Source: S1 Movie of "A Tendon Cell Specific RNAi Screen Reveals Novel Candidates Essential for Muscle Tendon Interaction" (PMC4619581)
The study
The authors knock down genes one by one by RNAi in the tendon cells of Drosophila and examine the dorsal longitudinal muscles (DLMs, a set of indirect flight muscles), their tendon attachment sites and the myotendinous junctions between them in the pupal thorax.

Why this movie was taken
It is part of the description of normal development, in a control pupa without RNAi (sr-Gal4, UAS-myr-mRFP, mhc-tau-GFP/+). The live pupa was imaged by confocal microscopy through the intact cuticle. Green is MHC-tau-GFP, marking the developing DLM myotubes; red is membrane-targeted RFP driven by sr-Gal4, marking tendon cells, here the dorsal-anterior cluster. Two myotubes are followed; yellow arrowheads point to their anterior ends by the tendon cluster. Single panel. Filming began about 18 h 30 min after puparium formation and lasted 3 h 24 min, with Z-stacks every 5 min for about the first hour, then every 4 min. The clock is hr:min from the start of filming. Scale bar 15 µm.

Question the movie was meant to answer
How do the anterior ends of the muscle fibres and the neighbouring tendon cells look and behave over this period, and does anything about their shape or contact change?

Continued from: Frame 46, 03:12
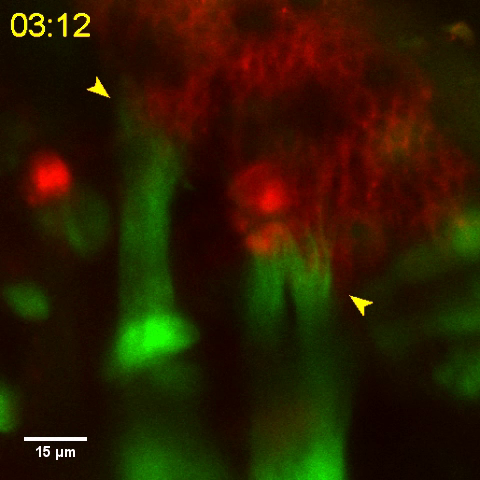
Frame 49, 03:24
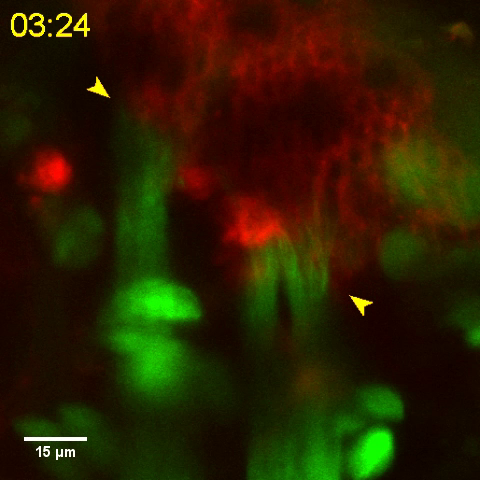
The second myotube is keeping its interlocked attachment to the end of filming, and the cleft behind its tip is at its darkest, with tau-GFP about a fifth of the level in the bundles on either side. Both halves end where they did and stay joined at the tip, so the fibre is probably splitting lengthwise without letting go of the tendon. By 03:24 hair-thin outer processes run well into the tendon, among long myr-mRFP strands. The first myotube's slanted front still abuts tendon membrane, and neither shaft clearly shortens. Over the whole movie, contact is sustained and the second myotube's cleft is the clearest lasting change; focus and passing cells keep me from claiming that muscle or tendon processes grew.

The two mRFP-rich bodies converge on the second tip, overlie its inner bundle at 03:20, then form an irregular mass farther forward by 03:24. That bundle persists beneath, so they are probably visiting cells.

The GFP-rich body across the first shaft advances about 7 µm by 03:16, opens a gap, then stays put while another gathers behind it. Clustered GFP-filled ovals also appear beside the second shaft. Both fit haemocytes carrying several muscle fragments, although engulfment itself is not seen.

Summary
Flight muscle can move the thorax only if its syncytial myotubes anchor to tendon cells in the epidermis. In other work, DLM processes interdigitate with tendon cells while the fibres are still splitting, and disappear once a mature junction has formed by 30 h after puparium formation (PMC7349286). Here the myotubes had already reached the dorsal-anterior tendon cluster when filming began, about 18.5 h. At first the tips bore long, thin tau-GFP processes; the second myotube's two prongs reached about 20 µm into the tendon (00:20) and were still traceable, faintly, at 00:45–00:50. At 00:56, after a change of focal plane, its tip resolved as a brush with myr-mRFP between the outer processes, and from about 01:00 as two bundles around a tendon-filled wedge. The contacts then held to 03:24, and neither shaft visibly shortened. The clearest lasting change was in the second myotube: from about 02:08 a lengthwise cleft opened behind its tip, lengthened from about 8 to nearly 20 µm by 02:48, and stayed, while the tip remained attached. Rounded cells, most likely haemocytes carrying muscle- and tendon-derived material, moved past throughout.

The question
The movie answers it partly. The anterior myotube ends are not blunt: they carry many fine processes that interdigitate, or at least closely overlap, with tendon membrane (00:56, 02:20, 02:48, 03:24, best in the second myotube). Contact persists from start to finish. Shape does change: the second myotube parts lengthwise behind a tip that stays joined and attached, probably the DLM split. The tips also look different early and late, with long isolated prongs giving way to a fringe of shorter processes and a few hair-thin ones, but the focal change at 00:56 and passing cells keep me from saying that processes shortened or grew. The tendon cells form a mesh aligned toward the muscle from the first minutes; that alignment does not measurably increase. Adhesion, junction assembly and tension are not visible, and the posterior ends are out of view, so whole-fibre compaction cannot be judged.

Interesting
1. The second myotube's cleft deepens from 02:08 to 02:48 in one place, its front end moving several micrometres toward the tip, while tendon outlines nearby stay similar. The strand linking the two myotubes fades over the same period (strong at 01:00, faint at 02:20, nearly gone by 02:24). Lengthwise splitting is the likeliest cause; in this study's tendon-knockdown movie from about 20.5 h, a myotube already shows two arms joined at the tip. Confidence is moderate, since focus could deepen the gap. A myotube membrane marker and full stacks would show whether it cuts through the fibre.

2. Rounded bodies carry GFP, mRFP or both, some as several inclusions (02:56). Haemocytes are known to break up larval muscle and carry the fragments, called sarcolytes (PMC12393715), which fits the GFP-filled ovals. I am fairly confident they are mobile cells, less so that they engulfed tendon membrane. A haemocyte marker with a lysosomal dye, and blocking uptake by *draper* RNAi in haemocytes, would test this.

3. Tendon cells are aligned with the muscle axis without visible muscle shortening. In other work, tissue tension rises between 18 and 22 h, and the tendon epithelium forms long extensions as myotubes compact (PMC6453563). Tension or the cells' own protrusion could align them here; confidence is low to moderate. Laser-cutting one myotube and measuring tendon recoil, with mosaically labelled tendon cells, would separate these.

